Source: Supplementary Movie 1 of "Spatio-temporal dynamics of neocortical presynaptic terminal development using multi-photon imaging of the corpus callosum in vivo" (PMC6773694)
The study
The authors label presynaptic terminals of corpus callosum axons in postnatal mice and image them by two-photon microscopy through cranial windows over the somatosensory cortex, over minutes and over days. AAV1 Cre-GFP is injected into one hemisphere at P4 in stop-flox synaptophysin-tdTomato mice; the opposite hemisphere is imaged under isoflurane anaesthesia.

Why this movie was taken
It is a short-interval time-lapse example from a P14 mouse, in upper cortical layers. Yellow is synaptophysin-tdTomato, marking presynaptic terminals (puncta). The thin coloured lines are software tracks of puncta positions, not fluorescence; their colour encodes time (colour bar at the bottom, purple-blue to yellow-white; which end is early is not stated). Z-stacks (1 µm steps) were taken every 30 s for 7.5 min. The clock shows min:sec. Scale bar 5 µm. A title card comes first; the sequence is then shown three times at 150x real time, so jumps back to the start are replays.

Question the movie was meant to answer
How do the positions of individual presynaptic puncta behave over several minutes in the developing cortex?

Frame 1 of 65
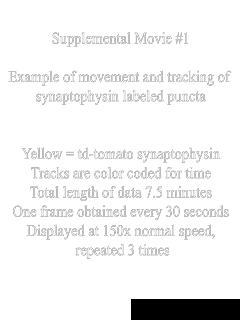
Callosal projection neurons, mainly pyramidal cells of layers 2/3 and 5, send axons across the corpus callosum to the opposite hemisphere, where they branch and form mostly glutamatergic boutons on their targets. Here Cre delivered to one hemisphere at P4 switches on synaptophysin-tdTomato, so labelled puncta in the opposite cortex should belong to axons that have crossed the midline. Synaptophysin is an integral membrane protein of synaptic vesicles; a punctum therefore reports a vesicle cluster, but does not by itself prove a synapse with a postsynaptic partner.

In other developing neurons, kinesin-3 motors such as KIF1A carry vesicle precursors along axonal microtubules, and packets pause, merge, split or are captured at nascent active zones, while scaffolds and actin hold established clusters in place. At P14, around eye opening and during rapid cortical synapse formation, both mobile and anchored pools are plausible. Sampling every 30 s for 7.5 min can separate puncta that jitter around one site from those that travel, although fast transport at about 1 µm/s could outrun the tracking between stacks.

This opening card shows no tissue, so the puncta's state is still unknown; it only confirms the label, the interval and that three replays represent one recording.

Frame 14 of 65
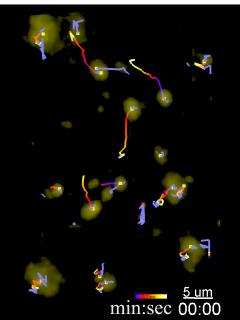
At the start of the recording, callosal axons hold synaptophysin in discrete clusters of very different sizes, so vesicle protein is already concentrated at many sites. The largest clusters, about 5-6 µm across, are too big for typical single cortical boutons; blur or several neighbouring boutons probably contribute, and some contain two tracked positions.

No motion has been seen yet, but the overlaid tracks already suggest two behaviours. Many puncta stay within 1-3 µm, consistent with anchored vesicle clusters, although several short paths lean the same way, so tissue drift may contribute. A few paths reach roughly 8 µm in differing directions, which shared drift cannot explain; these are probably vesicle packets carried along axons. Spread over 7.5 min, that is only about 0.02 µm/s, far below motor speed, implying slow or interrupted transport. The time pointer sits at the purple-blue end of the colour bar, and the long-path puncta sit near the purple-blue ends of their tracks, so these colours mark early times.

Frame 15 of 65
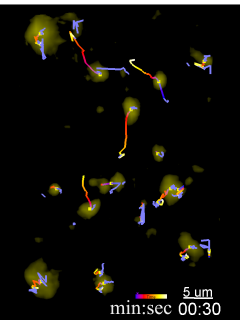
One vesicle cluster made a directed run while most others held their place. The compact punctum in the upper centre moved about 3 µm along its track in 30 s, carrying its whole synaptophysin signal with it, at a net speed near 0.1 µm/s. The large clusters shifted only about 0.3-0.6 µm, mostly leftward, so shared tissue drift cannot explain the run. A packet pulled by microtubule motors along the axon is the likely cause. In cultured cortical axons, synaptic vesicle protein carriers move at about 0.2 µm/s on average between pauses of roughly 100 s (PMC3103415), so a run that filled only part of this interval would look the same.

The punctum with the long downward track has barely moved, so clusters destined to travel do not all leave together; it may still be tethered. In the nearby small group, three upper bodies lie above a larger, brighter one. The middle of the three shifted about 1.4 µm upward and now bridges its left and right neighbours. The tracked position lies between the middle and right bodies, so contact, passing or a tracking swap are all possible.

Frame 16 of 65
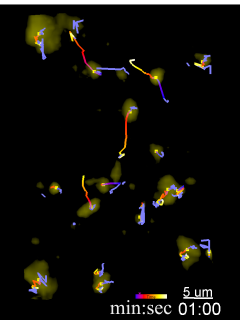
The fast-moving packet has almost stalled: after about 3 µm in the previous interval, the upper-centre punctum advanced only about 0.8 µm and began to turn along its track. Several large clusters also slipped leftward, typically by about 0.2-0.4 µm, so a minor part of this small step may be tissue drift. A run followed by near-arrest fits stop-and-go transport, probably because motors detached, switched or met local tethering. Whether the packet is being captured at a nascent release site cannot be judged from one pause.

In the small group, the middle and right bodies have drawn apart: the right one is now stretched and centred about 1.5 µm higher, while the middle one hardly moved. This argues against a stable merger, although exchange of vesicles during contact remains possible. The left body is dimmer and now looks like a side extension of the middle one. The tracked position jumped about 1.5 µm onto the stationary middle body, so this apparent run is probably at least partly a reassignment.

The punctum with the long downward track still holds its place, moving under 0.5 µm.

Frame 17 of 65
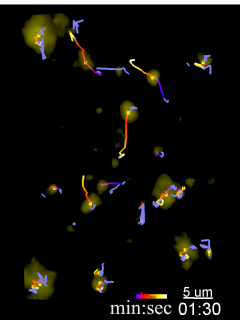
More vesicle clusters have now set off while the first runner stays paused, so callosal axons move their synaptophysin packets asynchronously. The upper-left punctum, near the largest cluster, advanced about 2 µm up its track (net about 0.07 µm/s). The small group's lower packet also began to rise, by about 0.8 µm. The large clusters slipped only about 0.3 µm, left and down, so drift explains neither move and motor-driven transport is likely. The upper-left punctum's outline became irregular, with a lobe toward a dim neighbouring spot; this could be contact, stretching or chance overlap.

The earlier runner moved only about 0.5 µm, extending its pause to a full minute. The punctum with the long downward track again barely moved.

In the small group, the stretched right-hand body lost most of its signal: its lower end withdrew by over 2 µm while its upper end advanced only about 0.5 µm. Vesicles may have dispersed, left focus or moved on as a smaller packet. The left body, dimming since the start, is now a faint separate spot, so it need not be a new piece split from the middle body, which keeps its place.

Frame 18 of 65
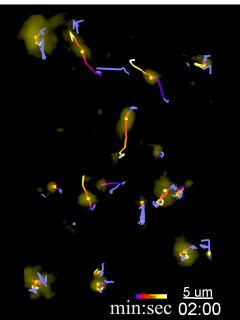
The vesicle cluster that had held its site for 90 s is now beginning to leave. The central punctum's tracked position moved only about 1 µm down its path, but its outline stretched from about 4 to over 5 µm along that path. Its leading end advanced about 2.6 µm and its trailing end about 1.2 µm, so the whole cluster is already moving. Motors may be pulling on a cluster whose rear is partly held back, although movement during the z-stack would also smear it. The leading tip now covers the place of a dim neighbouring spot, so merging could contribute as well.

The upper-left runner kept going, another 2 µm or so at about the same net speed. It is now elongated along its track, and its signal reaches beside the largest cluster; overlap with other boutons there could add to that length.

The first runner remains paused. In the small group, the lower packet rose about 1 µm, while the middle body barely moved. Above them, a dim spot lies about 1 µm beyond the right-hand body's remnant, so that remnant may be travelling on. Most other tracked clusters stayed near their sites, so movement remains confined to a minority.

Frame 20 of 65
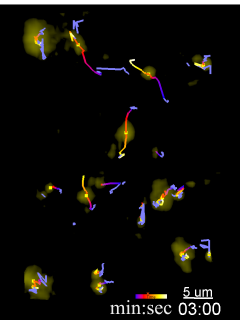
The central vesicle cluster has now left its site as a whole, so the stretching seen earlier was brief, not a lasting split. The body first became more compact as its rear moved up and its front drew back slightly, then the whole cluster moved on: its tracked position advanced about 1 µm in the first 30 s and 1.5 µm in the next (about 0.05 µm/s). This fits motor transport along the axon; part of the earlier stretch was probably smear during the z-stack or overlap with a dim packet. A faint extension now points toward a dim spot beside the end of its path.

The other movers have slowed. The upper-left runner stopped for 30 s, then advanced about 1.3 µm; the first runner crept only about 0.7 µm in a minute, and shared drift could supply part of that.

The small punctum on the thick vertical track appears to jump nearly 3 µm. Because faint signal exists at both ends, the tracker may have switched spots. The large clusters change outline but largely keep their places, as expected of anchored vesicle pools.

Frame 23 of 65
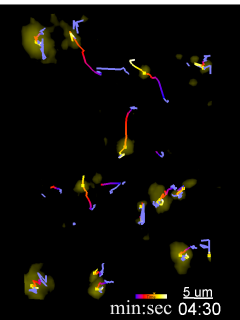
The vesicle packets are still being carried in small steps, far slower than an uninterrupted motor run. The central cluster moved about 2.4 µm further in 90 s, at 0.6-1.0 µm in each 30 s; the large clusters slipped about 0.5 µm the same way, so roughly 2 µm is its own movement. It stayed compact, so nothing lasting was left at its old site. The small group's lower packet rose about 0.7 µm, nearly paused, then rose about 0.9 µm more. This probably reflects intermittent motor engagement or obstacles along the axon; in worm neurons, vesicle precursors often pause where one microtubule ends (PMC7873188).

The upper-left runner reached the end of its path by 4:00, then stepped back slightly. It may be caught at a presynaptic site, although a reversal or pause would look the same. The first runner barely moved.

Three small, dim puncta have faded from view, two at the far left and one beside the central runner; dispersal, movement out of focus or threshold flicker could explain this. Signal at both ends of the thick vertical track supports two spots rather than one jumping cluster. Large clusters remain near their sites.

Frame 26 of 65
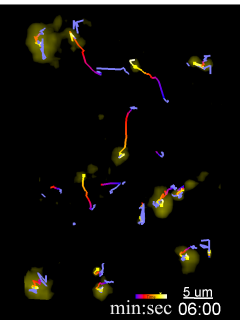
The first packet to run has resumed in its original general direction, so its long pause was not lasting capture. It crept nearly 2 µm along its path in 90 s (about 0.02 µm/s), a fifth of its opening speed. Most large clusters slipped together by about 0.5 µm the other way between 5:30 and 6:00, so shared drift did not produce its advance; the similar steps probably reflect frequently interrupted motor pulling.

The central packet did the opposite: it covered about 1.1 µm by 5:00, then settled near the end of its path for the next minute while shrinking. It may be docking at a presynaptic site, but another pause is equally possible.

In the small group, the lower packet rose about 1.6 µm, joined the middle body at 5:00-5:30, and separated again, smaller and dimmer. Vesicles could have transferred, but the neighbour did not clearly grow, so loss of focus or threshold flicker remains possible.

At the thick vertical track, the upper spot faded and the tracked position switched to the lower one, further supporting two dim sites. Apart from the shared slip, the large clusters remain near their sites.

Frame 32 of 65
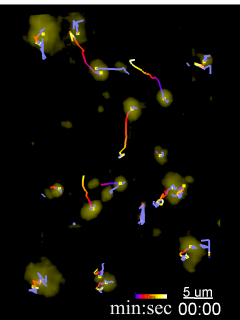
The recording ends with its runners mostly stopped and all dimmer; the current frame is the same tissue replayed from 0:00. The central vesicle packet stayed near the end of its path from 6:00 to 7:30, but shrank and dimmed. The first runner crept about 1.8 µm further and was faint but still present at 7:30. The small group's lower packet and middle body ended as one dim streak.

Three main movers lost about 70-80% of their synaptophysin signal from start to end, while three of the largest clusters lost at most about a quarter and the large right-hand one gained. Bleaching shared by all puncta therefore cannot explain the whole loss; vesicle dispersal along the axon or movement out of focus probably contributes.

End to end, the four main movers travelled roughly 6-9 µm: two up-left, one upward, the central one downward. Such divergence fits transport along different axons, or in both directions, which unlabelled axons cannot resolve.

The large clusters slipped together, mostly left until about 5:00 and down throughout, then partly back right, ending about 1-2 µm from their starts; this is probably tissue drift. The large right-hand one moved nearly 3 µm, and its smaller companion became separately visible, suggesting limited rearrangement between neighbouring sites.

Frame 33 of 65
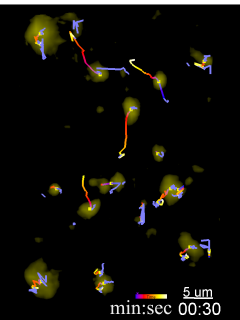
This is the recording's first 30 s replayed, so the system is not changing anew and the repeat run is not independent evidence. The first packet again covers about 3 µm and leaves no detectable synaptophysin at its starting site. The vesicle cluster therefore relocated as a unit, probably by motor transport, rather than shedding a small packet from an anchored pool.

The small group's upper part starts as three bodies. By 0:30 the middle one seems to have shifted upward by about 1.4 µm to touch its neighbours, while the left one stays and the right one barely moves. The tracked position falls between the middle and right bodies, so this path cannot be assigned to one packet.

The central cluster keeps its site but lengthens slightly toward its later route, perhaps an early pull against a tether, though this is close to frame-to-frame flicker. A dim spot beside the upper-left runner disappears; fusion, transport or loss from focus could explain it.

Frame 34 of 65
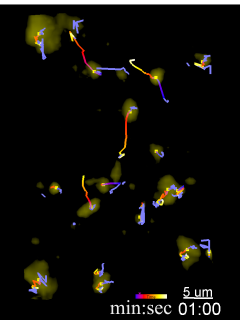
Replayed from 0:30 to 1:00, the first packet is again nearly halted after its run: it advances about 0.8 µm, while the large clusters slip left by typically 0.2-0.4 µm, so drift could supply a minor part of that step. The upper-left runner's body shifts by a similar amount, about 0.9 µm, so transport there is not yet clear.

Rearrangement is strongest in the small group. The middle body stays put while the right one lengthens and its centre rises about 1.5 µm, perhaps a vesicle packet pulled along a differently oriented axon stretch. The tracked position instead goes to the stationary middle body, so this path follows a tracker switch, not that movement.

The central cluster holds its site and becomes shorter again, so its lengthening at 0:30 was probably flicker rather than an early pull. Dim spots appear and vanish between stacks, including one about 5 µm from the upper-left runner, so their loss or gain is weak evidence of fusion or dispersal.

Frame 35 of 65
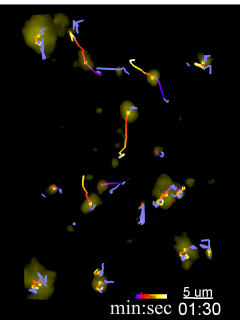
The upper-left vesicle packet now clearly departs. Replayed from 1:00 to 1:30, it moves about 2 µm (roughly 0.07 µm/s) while the first runner and central cluster shift only about 0.3-0.6 µm, little more than the shared slip. No comparable body stays behind, so the vesicle pool relocates largely as a unit, probably motor-driven; its ragged outline could reflect stretching or contact with a dim neighbour. The small group's lower packet starts in the same interval, rising about 0.8 µm against the downward slip.

The small group's right-hand body loses most of its synaptophysin signal. Its lower end retracts over 2 µm while its upper end advances only about 0.5 µm. Vesicles may have dispersed or left focus, or a smaller packet may have moved on upward.

Dim spots appear between this remnant and the central cluster, beside the cluster's later route. They might be small packets along one axon, but similar spots flicker elsewhere and no axon is labelled. The large clusters change outline yet largely keep their places.

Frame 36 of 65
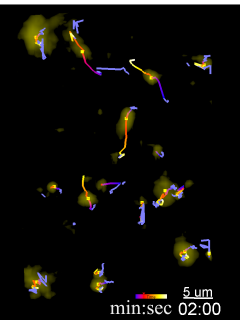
The central vesicle cluster begins to move in this replay of 1:30 to 2:00, and its leading end runs ahead of its rear. The front advances about 2.6 µm and the rear about 1.2 µm, so no part of it stays fixed. The tip lies beside the later path, over the place of a dim spot that is no longer separate. The cluster may therefore be joining a small packet as motors pull it, although that spot could simply have flickered out.

The upper-left packet also moves on by about 2 µm and elongates to roughly 6 µm, but in a different direction, which argues against one tissue shift. Its front now reaches dim signal already present near the path's end, so overlap could supply part of that length.

The small group's lower packet rises about 1 µm as a unit while the middle body barely moves. The dim spot that followed the right-hand body now lies about 1 µm higher, in line with that body's earlier rise, which suggests a fading packet still on the move. The first packet remains paused, and the large clusters change outline without leaving their sites, consistent with anchored vesicle pools.

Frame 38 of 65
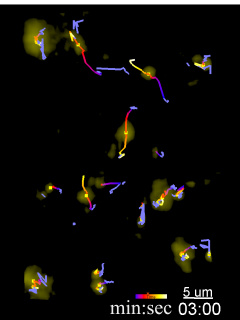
The central vesicle cluster is now travelling as a more compact body, still on a replayed stretch of transport. Its tracked position advances about 1.0 µm from 2:00 to 2:30 and 1.4 µm by 3:00. By 2:30 its rear had moved up and its front had drawn back slightly, so some of the long outline at 2:00 was probably smear or an overlapping dim packet, not the cluster being stretched by motors.

By 3:00 a thin tail points ahead of the cluster, alongside a dim spot near its destination. That spot is present in all three stacks and continues the upward line of the small group's right-hand body, so it may be that body's slowing remnant. The two remain separate, and no delivery is shown.

The upper-left packet pauses for 30 s, then moves about 1.3 µm, while the first packet gains under 1 µm. This staggered timing supports independent, interrupted transport over common drift. The large clusters change outline but mostly keep their places.

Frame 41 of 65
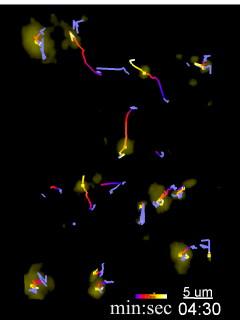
The callosal axons move two vesicle packets in opposite directions during the same 30 s of this replay, strong evidence for local transport over tissue shift. From 3:00 to 4:30 the central cluster moves down by 0.6-1.0 µm in each interval, while the small group's lower packet rises 0.7 µm, nearly pauses, and rises about 0.9 µm more by 4:30. They are probably pulled by separate motor teams.

The dim spot near the central packet's destination and the thin tail are gone at 3:30, before the packet arrives, and only faint flecks return, so no lasting vesicle pool was seen waiting there.

Beside the large right-hand cluster, a dim punctum enlarges over the last two stacks until it touches the smaller companion. Vesicles may be accumulating there, but change of focus or threshold flicker could produce the same growth; the companion's tracked position shifts toward the contact while its body largely stays, so no merger is established. The largest clusters again largely keep their places.

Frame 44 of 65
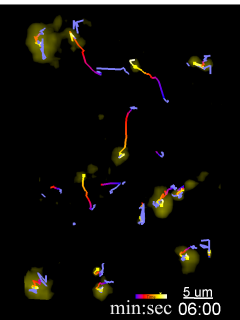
Still in the replay, the first vesicle packet keeps creeping while the central one stops, so neighbouring packets switch transport on and off independently. From 4:30 to 6:00 the first packet advances about 0.4-1.0 µm in every 30 s, probably through repeated brief motor pulls. It continues left while most large clusters slip right by about 0.5 µm at 6:00, so drift is not carrying it. The central packet moves about 1.1 µm down by 5:00, then stays near the end of its path, either caught there or merely paused.

The small group again shows contact: the rising lower packet and the middle body form one bridged signal at 5:00-5:30, then part by 6:00. The middle body now lies nearly 2 µm up and left of its 4:30 place, and the lower packet is smaller. Vesicle exchange or passing is possible, so neither body's identity is secure after contact.

The dim punctum beside the large right-hand cluster's companion shrinks and separates by 5:30, then regains contact at 6:00, which looks more like threshold or focus flicker than lasting vesicle accumulation.

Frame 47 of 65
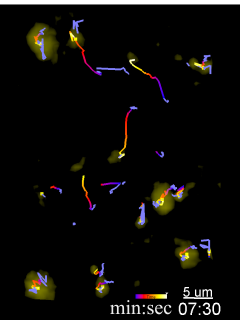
The moving vesicle packets are mostly settling as this replay ends. The upper-left packet has stayed within about 1 µm of its end point since 6:00, and its bridge to the largest cluster is gone by 7:00, so that contact brought no lasting merger. It has now been there for over 3 min; pauses of vesicle carriers in cultured cortical axons average under 2 min (PMC3103415), so capture at a presynaptic site is plausible, though a longer pause is possible. The central packet stays near the end of its path but shrinks by over a third by 7:00, so its vesicles may be dispersing or leaving focus.

The first packet is dim but still present at 7:30, about 1.8 µm beyond its 6:00 position, so it alone kept creeping.

The small group's lower packet and middle body join by 6:30, narrow at 7:00 and end as one dim streak, so vesicles may be exchanging, but the streak cannot be assigned to one body.

A far-left punctum reappears at 7:30, making flicker or focus likelier than dispersal there. Two lobes at the thick vertical track at 6:30 again support two sites. The large clusters remain near their sites.

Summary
Callosal neurons carry synaptophysin, with other vesicle proteins, into axons that have crossed the midline, where it collects in clusters. A punctum therefore reports a vesicle pool, not necessarily a working synapse. Over 7.5 min, most pools stayed near their sites while a few relocated.

The first runner moved about 3 µm by 0:30, stalled, then crept on to about 9 µm in all. The upper-left packet clearly left between 1:00 and 1:30, moved about 7 µm, and stayed near its end point from 4:00. The small group's lower packet rose from about 1:00, but its identity became uncertain after contact with a neighbour at 5:00-5:30. The central cluster held until 1:30, moved about 7-8 µm down, and stopped near 5:00. A fifth, fading body in the small group may also have risen about 5 µm by 2:30.

Staggered starts, pauses and opposed directions suggest interrupted motor transport along axons, although neither motors nor axons are visible. The large pools mostly kept their places, apart from a shared slip of up to about 2 µm that is probably tissue drift. The second and third showings are exact replays.

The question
Partly answered. Individual puncta do not behave alike: most wander within about 1-3 µm, much of it shared drift, while a minority relocate 6-9 µm in bouts separated by pauses. Frame 32 (0:00), frame 17 (1:30), frame 36 (2:00) and frame 47 (7:30) show this best; the central and upper-left packets end far from their origins in different directions, while the large clusters remain nearby.

Net speeds were at most about 0.1 µm/s, but 30 s sampling hides brief fast runs. In cultured cortical axons, vesicle protein carriers average about 0.2 µm/s between pauses of nearly 2 min and cover about 9 µm (PMC3103415), a similar pattern. Some paths are unreliable because the tracker switched bodies, notably in the small group and the thick vertical track, and probably on the straight path joining the upper-left packet to a dim neighbour. One field from one animal cannot give a mobile fraction or show whether stopped puncta become synapses.

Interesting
1. Whole vesicle clusters relocated, leaving no detectable pool behind. This could mean that immature presynaptic sites move as units, or that these are transport packets, or that the axon branch itself shifts. In developing GABAergic cortical axons, changes in synaptophysin puncta closely followed changes in the bouton's own fluorescence (PMC3512030), so a moving swelling is a real alternative. I am fairly sure of the relocation, not of its cause. Faster imaging with an axon fill and a labelled active-zone protein such as Bassoon could separate these.

2. The largest pools stayed put and kept most of their signal, whereas three small to medium movers lost about 70-80% of theirs. Larger sites might be better anchored by scaffolds or a postsynaptic partner, and movers might shed vesicles as they go; but blur and merged boutons could inflate size, and movers could leave focus. Confidence is low with so few movers. Measuring mobility and signal against size in many animals, with deeper stacks and a postsynaptic label, would test it.

3. Two bodies in the small group touched, separated and joined again from 5:00. Vesicles might be shared between neighbouring sites, or the bodies may simply overlap. The study's other recordings, at P18, show one punctum dividing and two consolidating within 10 min, so exchange is plausible. Confidence is low here because focus and display threshold also change outlines. Photoconverting one punctum's synaptophysin and following it into its neighbour would decide.

